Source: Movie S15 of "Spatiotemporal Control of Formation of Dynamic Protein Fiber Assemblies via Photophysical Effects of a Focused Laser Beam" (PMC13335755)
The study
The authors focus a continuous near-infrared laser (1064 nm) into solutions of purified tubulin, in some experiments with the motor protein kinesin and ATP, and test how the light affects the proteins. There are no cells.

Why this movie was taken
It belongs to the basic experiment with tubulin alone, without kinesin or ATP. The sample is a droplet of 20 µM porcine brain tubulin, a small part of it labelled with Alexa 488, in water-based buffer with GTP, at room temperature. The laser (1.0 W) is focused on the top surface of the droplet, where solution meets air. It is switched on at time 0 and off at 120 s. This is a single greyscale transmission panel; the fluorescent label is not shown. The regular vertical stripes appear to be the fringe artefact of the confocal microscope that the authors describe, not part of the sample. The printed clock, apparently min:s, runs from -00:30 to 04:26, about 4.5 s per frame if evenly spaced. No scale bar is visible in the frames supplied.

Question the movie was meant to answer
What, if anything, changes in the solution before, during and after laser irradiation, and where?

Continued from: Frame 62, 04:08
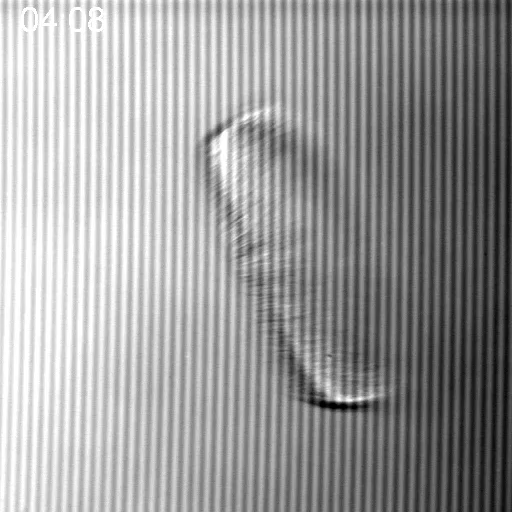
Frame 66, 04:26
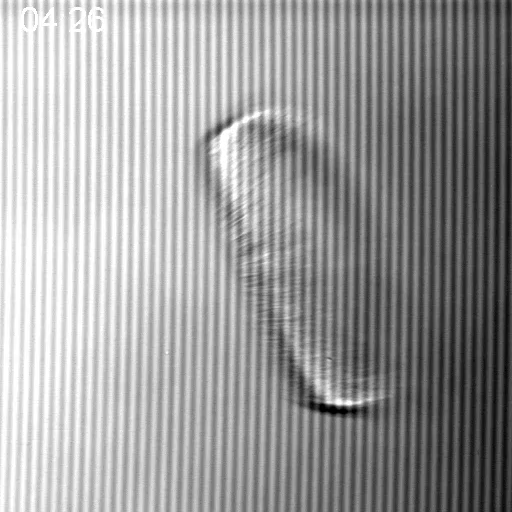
The tubulin sheet is essentially at rest by 146 s after light-off, having outlasted the irradiation that formed it. A small change comes mainly in the first 4.5 s step: both creases' bright and dark bands broaden slightly, and a broad dark shade becomes clearer along the sheet's upper inner side. After that, almost nothing changes. This fits a slight focus drift better than renewed folding. A speck within the sheet stays beside the same spokes and shifts only minutely, together with the lower crease, so any residual creep or sample drift is very small.

The spokes still cross the border in the same fan, at a nearly steady focus, which makes their persistence easier to trust than during the earlier refocusing. The laser therefore left a lasting, mechanically connected assembly where the solution had been featureless, while the round central body was lost with the light. Stable bundled microtubules or a pleated, heat-set tubulin film remain possible; transmission contrast alone cannot decide, and slow loss of single filaments would go unseen.

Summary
Dissolved GTP-tubulin, probably partly adsorbed at the air surface, shows no visible structure at -00:30. A speck marks the focus by 1 s of irradiation and a spoked patch by 6 s, probably because optical force concentrates tubulin while warming and flow may assist. The patch spreads until 120 s, its area rising roughly with time. Coarse spokes keep their direction, as in a connected network, and fine spokes mark the rim. A round central body, outlined by about 79 s, also grows.

By 02:05 the central body has vanished, so it probably needed light or heat. The spoked material survives, but one side tips or folds: by 02:09 its edge has swept inward by about a third of the patch's width. Most movement is over by 02:41, leaving a thin, creased sheet. Later fading and return of spokes, including at 03:45, mainly reflect focus changes. The sheet persists to 04:26.

Two companion recordings help. Fluorescence of apparently this droplet shows that the patch contains labelled tubulin. Another recording, apparently between crossed polarisers and of a similar patch whose composition I could not check, shows a four-lobed cross that grows under the laser and leaves a lasting signal afterwards. Radially aligned microtubules give such crosses in heated, evaporating droplets of 180 µM tubulin (PMC7147791). This makes ordered filaments more likely than an unordered film, but does not prove microtubules.

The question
The movie answers where and when clearly, but what only partly. Before irradiation (-00:30) the solution has no resolvable assembly. During it (00:01 to 02:00), a spoked assembly forms at the focus and spreads outward, probably within the surface layer, with a round body at its centre. Afterwards (02:05 onward), the body is gone and the assembly becomes a folded sheet, which still shows ordered spokes at 03:45 and 04:26. Persistence beyond 146 s is untested. Transmission contrast cannot identify the material as microtubules, measure tubulin concentration, or separate optical force from heating. This is one droplet, without a protein-free or other-protein control.

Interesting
1. The assembly's area grows roughly linearly with time, and inner texture moves outward by roughly half the rim's late advance. Tubulin may therefore both push or stretch the network outward and join near its edge. I am fairly sure of the trend, less so of the mechanism. In gold particles, light scattered from the focus can extend trapping beyond it (PMC9464242), which might also act here. Adding differently labelled tubulin midway would show where new protein enters.

2. Two structures differ in their need for light: the central body vanishes within 5 s, while the spokes persist. Labelled tubulin is only about 1.1 times brighter at the body than around it, so a dense drop is unlikely; a heated surface deformation is my best guess. Fluorescence sectioning, and heavy water to reduce heating, would help.

3. After light-off the sheet tips or folds, yet keeps its spokes. At one focus they fan from the old laser spot (03:54); at another they run nearly parallel (03:45), as two layers of a folded sheet would. I am moderately sure of connectivity and folding, but not that spokes are microtubules. A focus series would test the fold. Cooling, colchicine before irradiation, electron microscopy and an albumin control could distinguish polymer from denatured film.

